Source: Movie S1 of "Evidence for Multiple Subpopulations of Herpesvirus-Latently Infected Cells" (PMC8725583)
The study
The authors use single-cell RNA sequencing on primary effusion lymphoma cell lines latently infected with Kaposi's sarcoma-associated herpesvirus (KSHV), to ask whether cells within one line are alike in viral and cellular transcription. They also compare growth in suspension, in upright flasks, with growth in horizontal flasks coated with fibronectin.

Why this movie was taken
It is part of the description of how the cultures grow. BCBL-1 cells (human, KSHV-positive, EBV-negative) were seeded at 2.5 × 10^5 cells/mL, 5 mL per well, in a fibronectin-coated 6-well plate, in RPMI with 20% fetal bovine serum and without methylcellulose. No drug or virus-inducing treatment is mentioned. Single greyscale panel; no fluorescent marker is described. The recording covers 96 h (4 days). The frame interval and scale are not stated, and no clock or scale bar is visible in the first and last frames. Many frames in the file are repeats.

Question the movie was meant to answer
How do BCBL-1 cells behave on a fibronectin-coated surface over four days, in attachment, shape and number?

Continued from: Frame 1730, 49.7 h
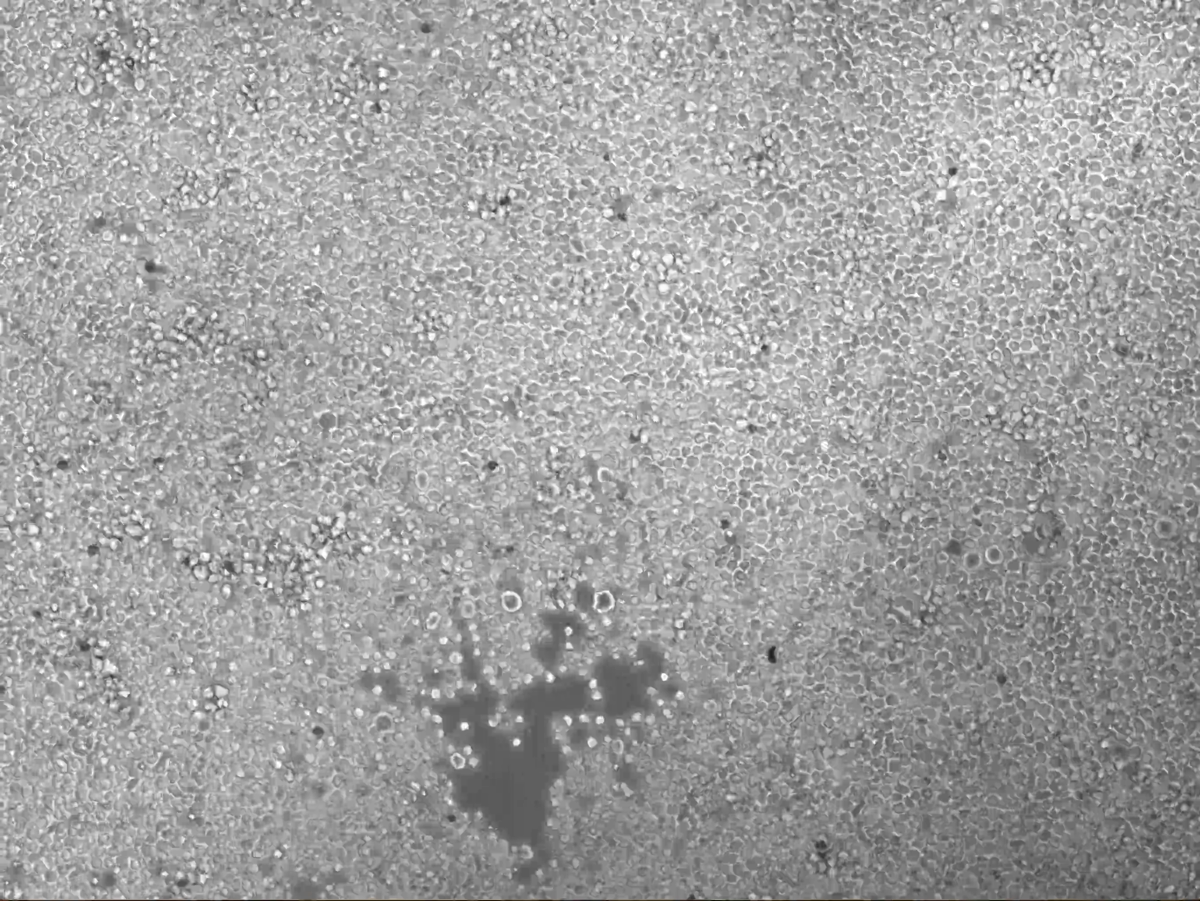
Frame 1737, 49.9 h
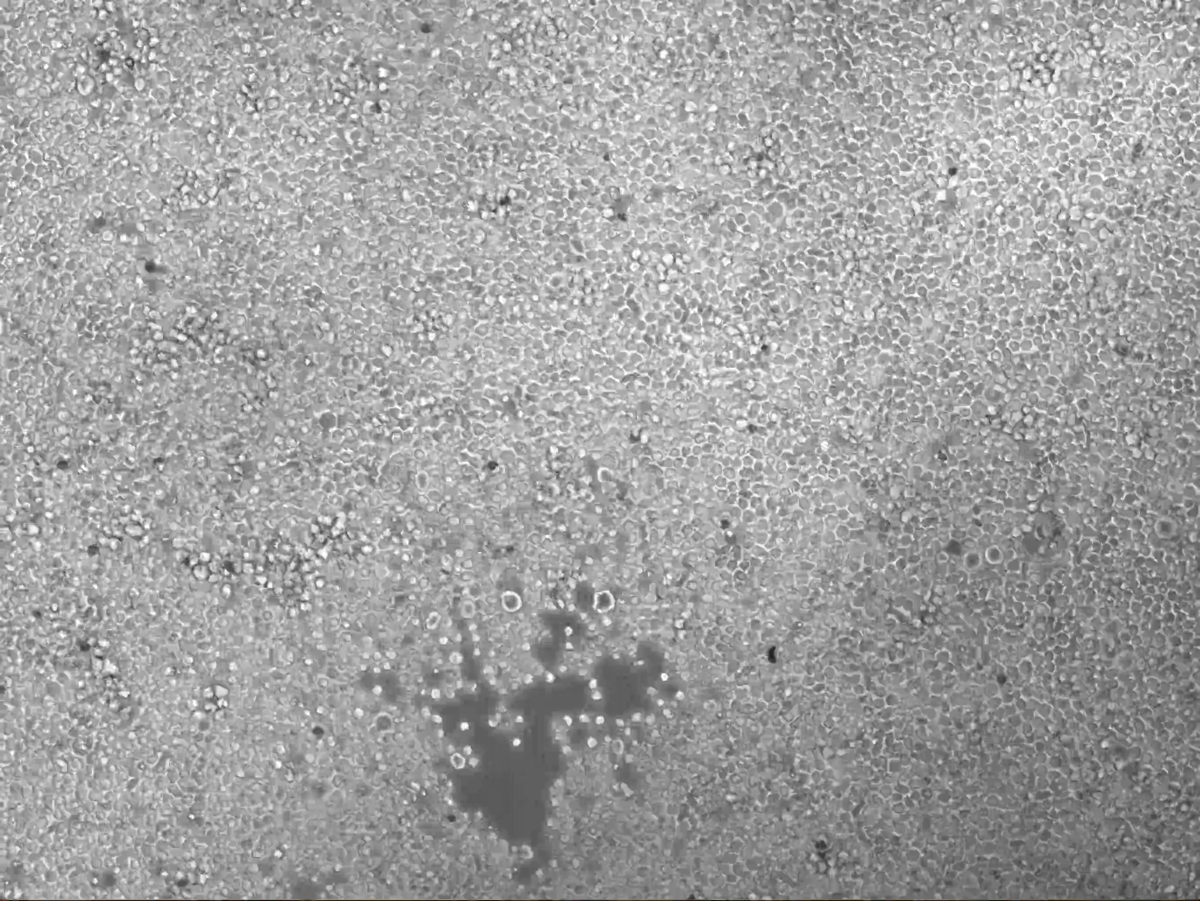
The BCBL-1 sheet shows no change between 49.7 and 49.9 h: the branched gap, the single cells along its margin, the two large ring-like cells beside it and the rounded clusters all keep the same positions and outlines. Even the loosely held round cells at the gap's edge stay put, although such cells exchanged places within about 10 to 20 minutes earlier. Both frames repeat the same exposure, so this cannot be read as a pause in movement, firmer attachment to fibronectin or arrest of growth by crowding. The state at 49.7 h therefore stands: a nearly confluent, tightly packed population with one remaining gap.

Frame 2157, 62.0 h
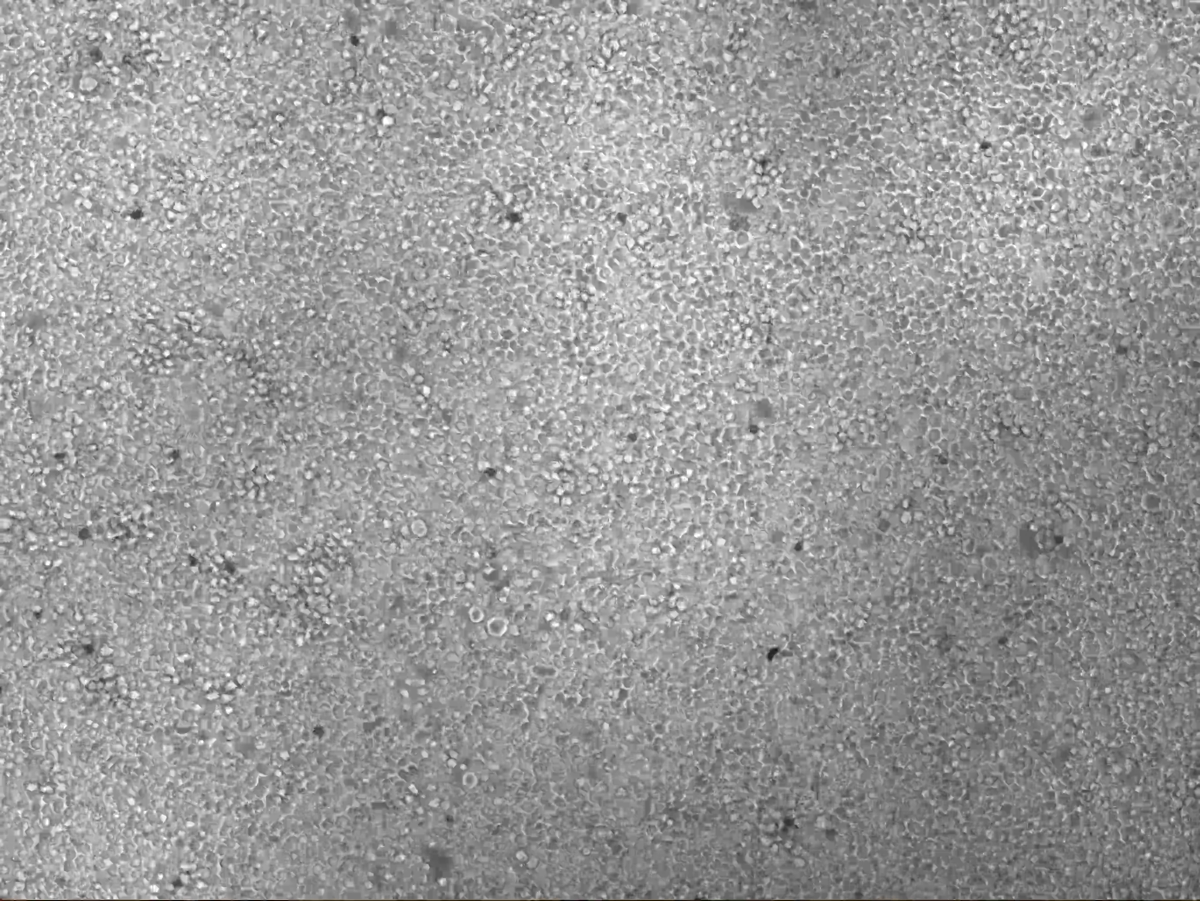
The BCBL-1 cells have closed the last large gap and reached essentially complete confluence, with only a few small dark patches left, one near the lower border, that may be tiny bare spots. The gap's right arm fills first, by 51.9 h. The remainder changes shape but hardly shrinks until about 55 h, while rounded singles and short strings enter it; it then breaks into islands of bare surface and closes, mostly between 55 and 60 h. Cells fill it from several sides while the fixed speck stays put, so this is local infilling, not one advancing front.

No comparable gap opens elsewhere to pay for this cover. The mosaic away from the gap also tightens: neighbouring cells lie about 4% closer at 62 h than at 50 h, so packing density is roughly 8% higher. More cells in the same field fits continued proliferation better than stretching or flattening to fill the gap, although cells from outside the field or a focus change could contribute. From here, cover can no longer report growth; tighter packing or piling must.

Large ring-like cells remain beside the former gap, and several rounded clusters persist without spreading across the sheet, so there is no sign of widespread lysis.

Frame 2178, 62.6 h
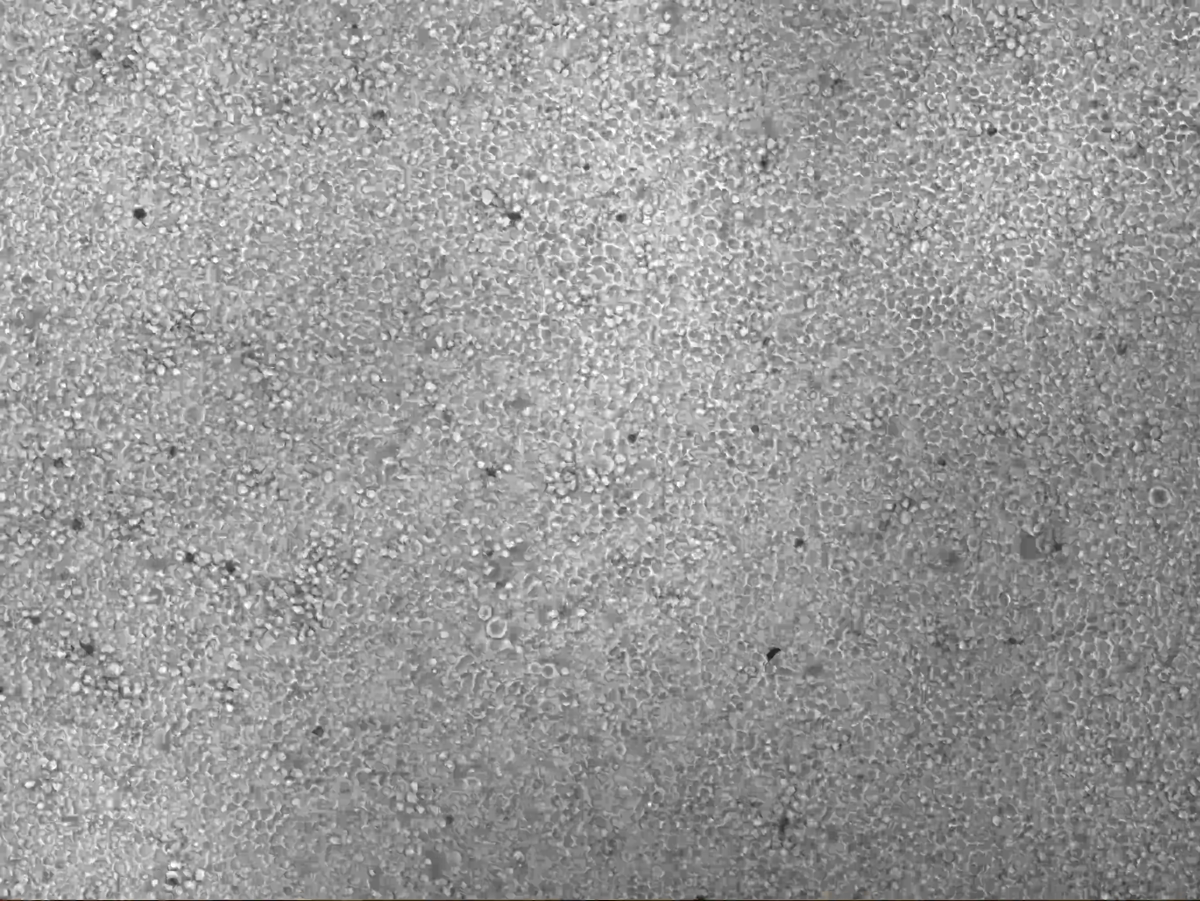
The confluent BCBL-1 sheet is still exchanging neighbours locally, with no measurable net growth over this half hour. Its mosaic stays closed, but the small dark patches turn over: two in the upper right-central sheet, each about one to a few cells wide, persist to 62.3 h and are gone by 62.6 h, another appears briefly left of centre, and a larger one near the right side persists. If these are bare spots, as I suggested, cells are probably opening and refilling them through small shifts and weak contacts; out-of-focus cells or material above the sheet could look similar. Filling this fast need not involve division.

Of the paired ring-like cells near the former gap, the larger stays put while the smaller shifts beside it, so confluence has not locked every cell in place. Some smaller rings are no longer distinct, but changing sharpness prevents calling that lysis. Rounded clusters largely persist, with slight rearrangement, and do not clearly expand.

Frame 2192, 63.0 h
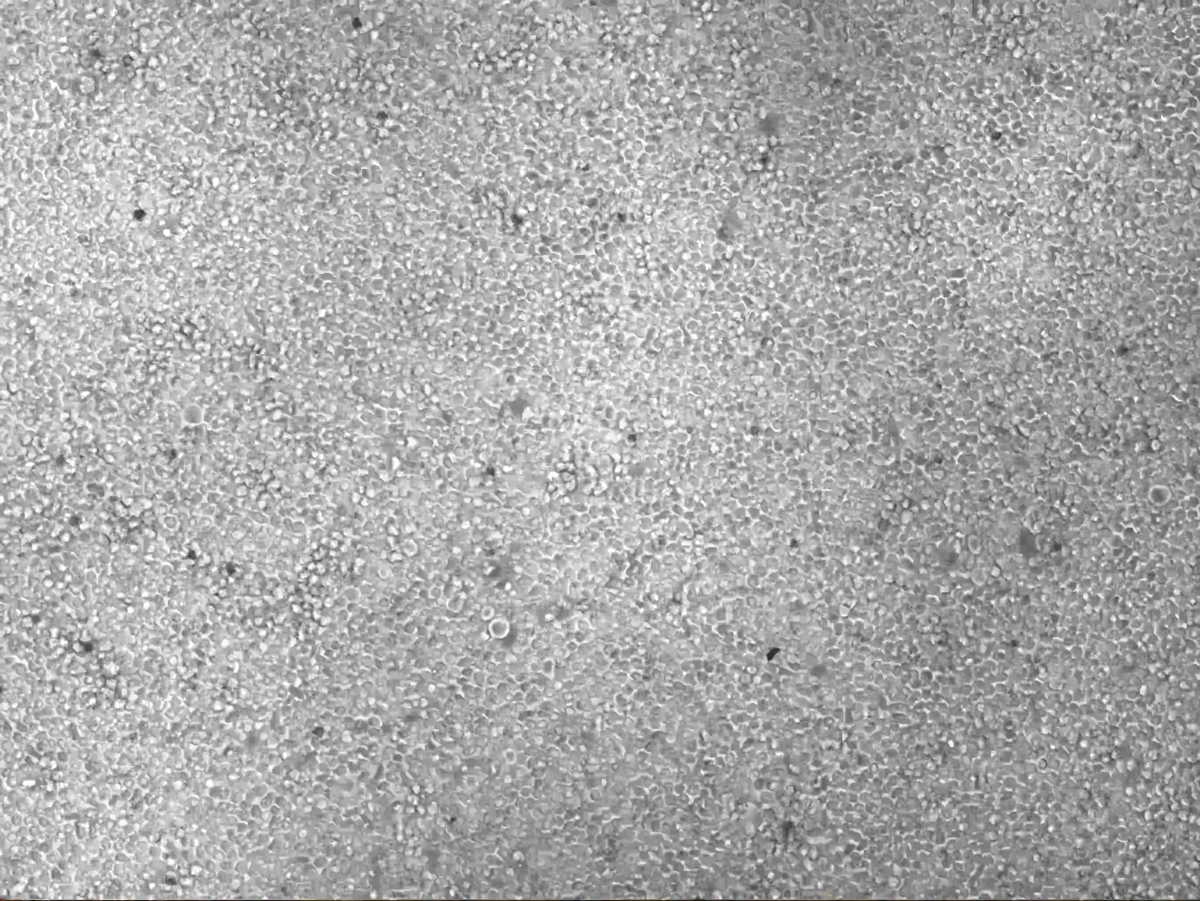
The BCBL-1 sheet stays confluent and loosely mobile, with no measurable growth over this interval of about 25 minutes. The image at 62.7 h repeats the 62.6 h exposure, so its stillness says nothing about the cells; the only new view comes by 62.9 h. There the packed mosaic is clearer across much of the sheet, but the image sharpens and brightens at the same moment, so this is not evidence of tighter packing.

Small dark patches are distinct again in the upper right-central sheet, close to those I described as gone at 62.6 h. That weakens my reading of rapid opening and refilling, because blur may have hidden them. The larger patch near the right side does narrow, as if neighbouring cells encroach on it, which small shifts could achieve without division.

Some dark specks shift slightly while two others stay fixed, so the moving ones are probably carried by cells or lie loose on them. A ring-like cell is again distinct on the left, and the paired rings near the former gap remain intact. Most rounded clusters persist without expanding, so I see no spreading cell loss.

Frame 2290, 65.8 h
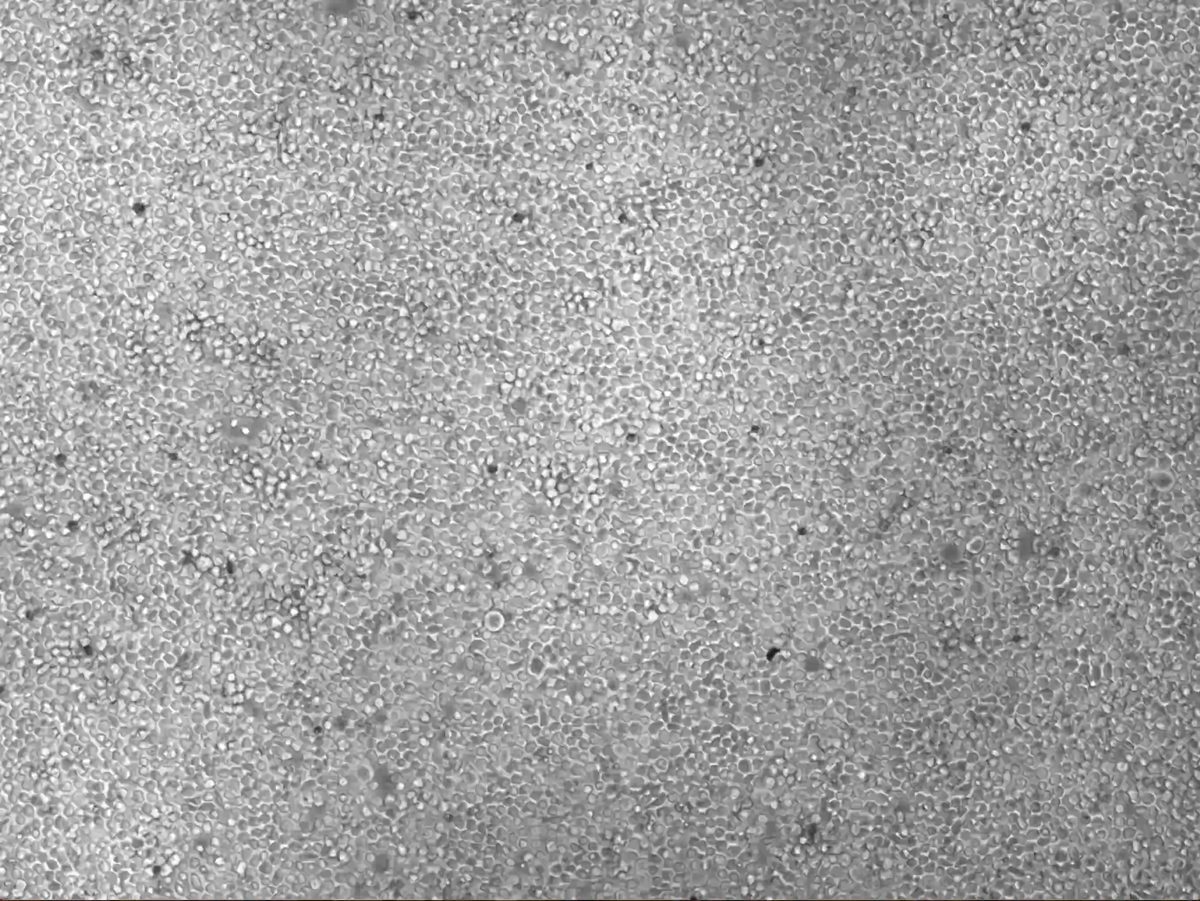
The confluent BCBL-1 sheet keeps opening and resealing small holes, so its cells still slide past one another and hold only loosely to neighbours and fibronectin. Near the paired ring-like cells, patches enlarge to several cells across by about 64.9 h, then shrink. Another appears in the upper left-central sheet only at 64.9 h. On the left, a patch opens by 65.4 h beside a large ring-like cell's former position, and at 65.8 h holds a few bright, rounded cells.

Because neighbouring mosaic stays readable, blur alone does not explain these patches, which restores my earlier reading of rapid turnover; material above the sheet remains possible for some. Closure within half an hour needs only cell movement, and growth cannot be measured here.

The left-hand ring and the smaller of the pair are no longer distinct by 65.8 h. Another large ring a few cell diameters from the pair becomes distinct at about 63.3 h, fades by 65.6 h and is faintly visible again at 65.8 h, so losing sight of a ring need not mean lysis; focus, vertical movement or displacement are likelier. Rounded clusters rearrange but mostly persist, without spreading cell loss.

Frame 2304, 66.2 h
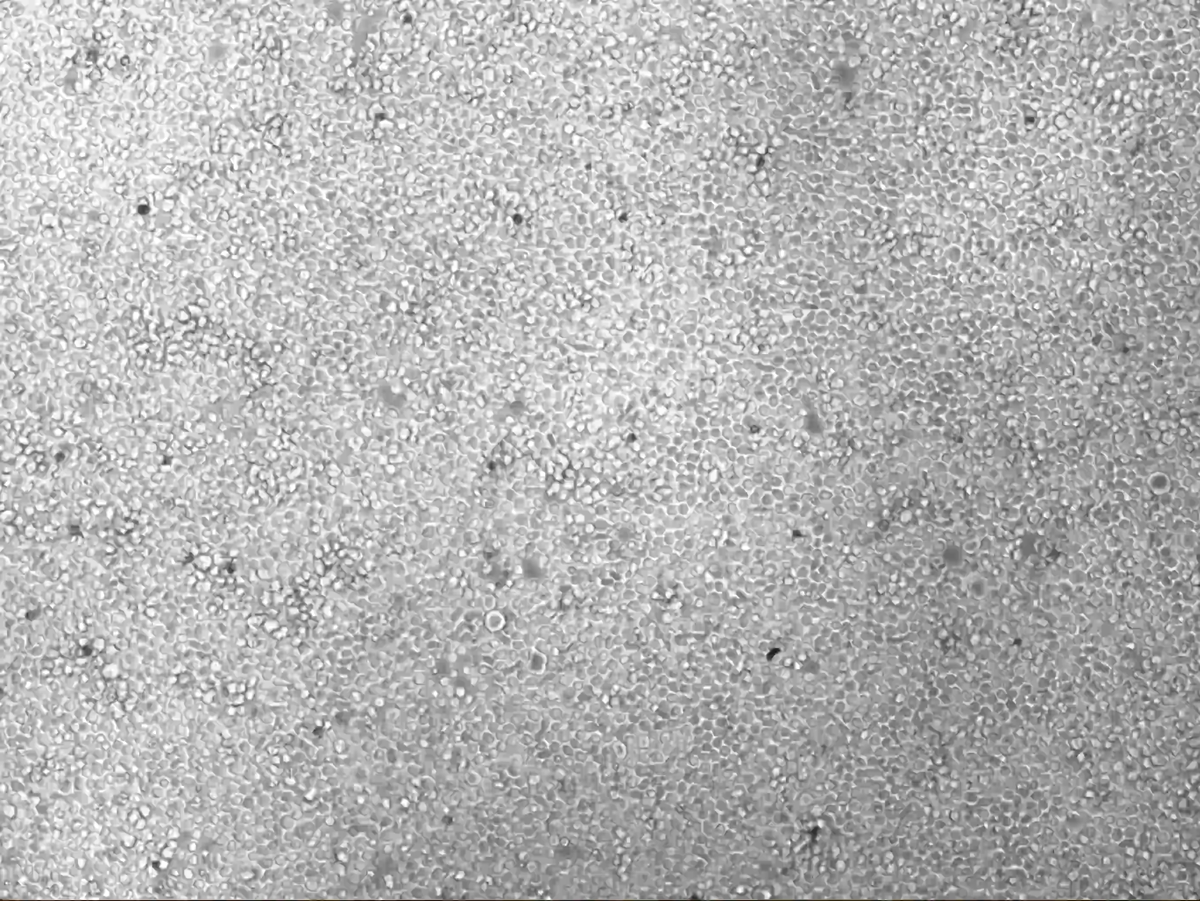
The BCBL-1 sheet stays confluent while small holes keep turning over, so its cells are still shifting locally rather than locked in place. On the left, the patch that held a few bright, rounded cells is refilled by 66.2 h, while new patches up to a few cells wide appear to its upper right, right of centre and near the top. Two patches in the right-hand sheet persist. Holes therefore come and go with no clear net gain or loss of cover, as expected if weakly held neighbours slide past one another. Division is not needed, and some patches may still be material above the sheet.

A blurred oval near the right margin is now a crisp ring-like cell. That makes focus or vertical movement a better explanation than lysis for some rings I lost earlier. The larger ring beside the former gap stays intact.

Rounded cells stand out more in several clusters, including some on the right, but the image is also brighter and sharper, so I cannot call this added piling or death.

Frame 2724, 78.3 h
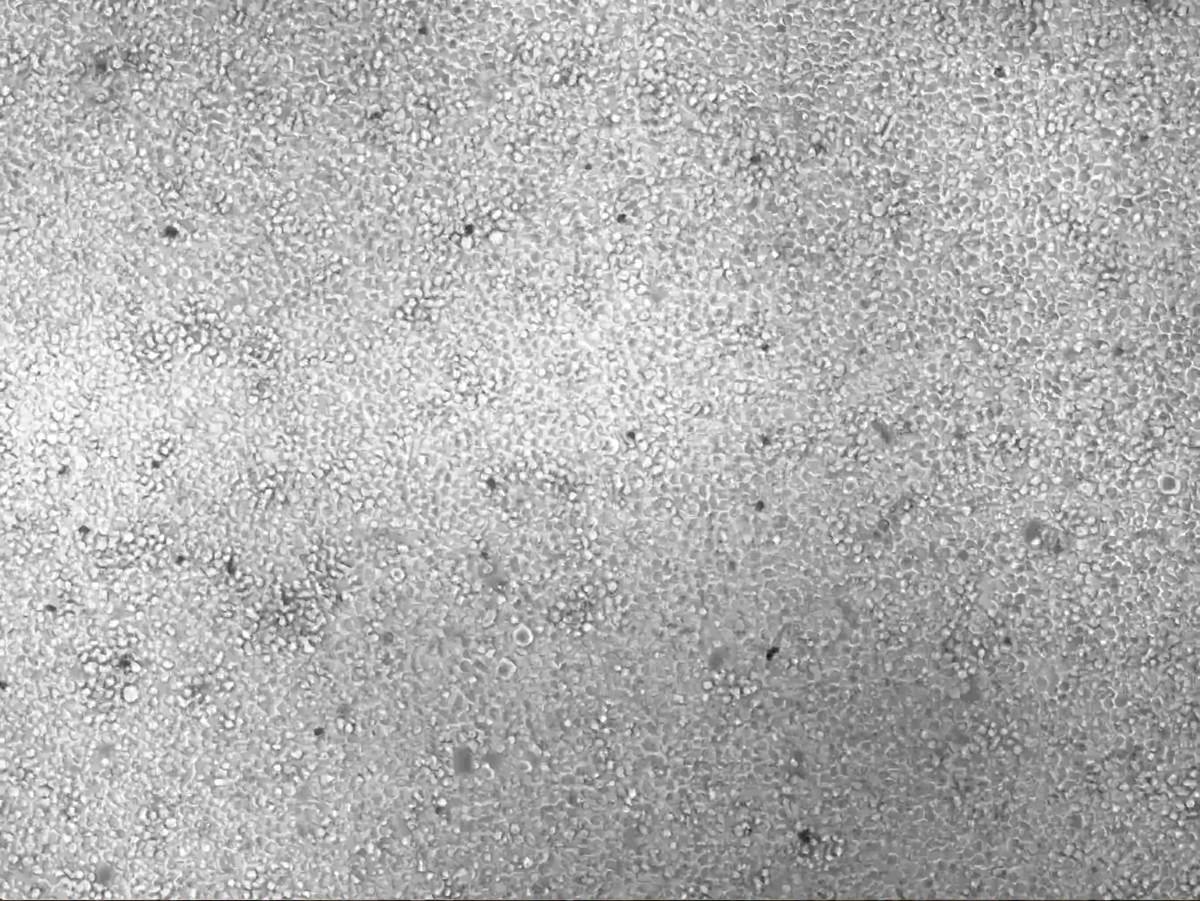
The BCBL-1 cells, with no bare surface left to claim, appear to be packing tighter and starting to pile up locally. In the lower left-hand sheet, loosely scattered rounded cells gather into a compact, darker cluster by about 74 h that persists to 78.3 h, and another becomes distinct below centre by 78.3 h. This qualifies my earlier view that clusters do not expand. Neighbouring cells across the sheet also lie about 5% closer by 78 h than at 66 h, most on the left, where rounded cells are common, and only 2 to 3% on the right. Continued division, pushing weakly attached cells upward, is probable, though rounding, regrouping and changes in focus could contribute, and viability is unknown.

The crowded sheet still creeps. One dark speck shifts two to three cell diameters, mainly by 70 h, while another drifts the opposite way more gradually; other specks stay fixed, so neighbouring cells probably carry the movers locally. The larger ring-like cell near the former gap also moves about two diameters, mostly early, and a smaller companion is visible beside it. Such slow displacement fits movement restrained by crowding, not arrested.

Small holes still come and go, with no spreading cell loss.

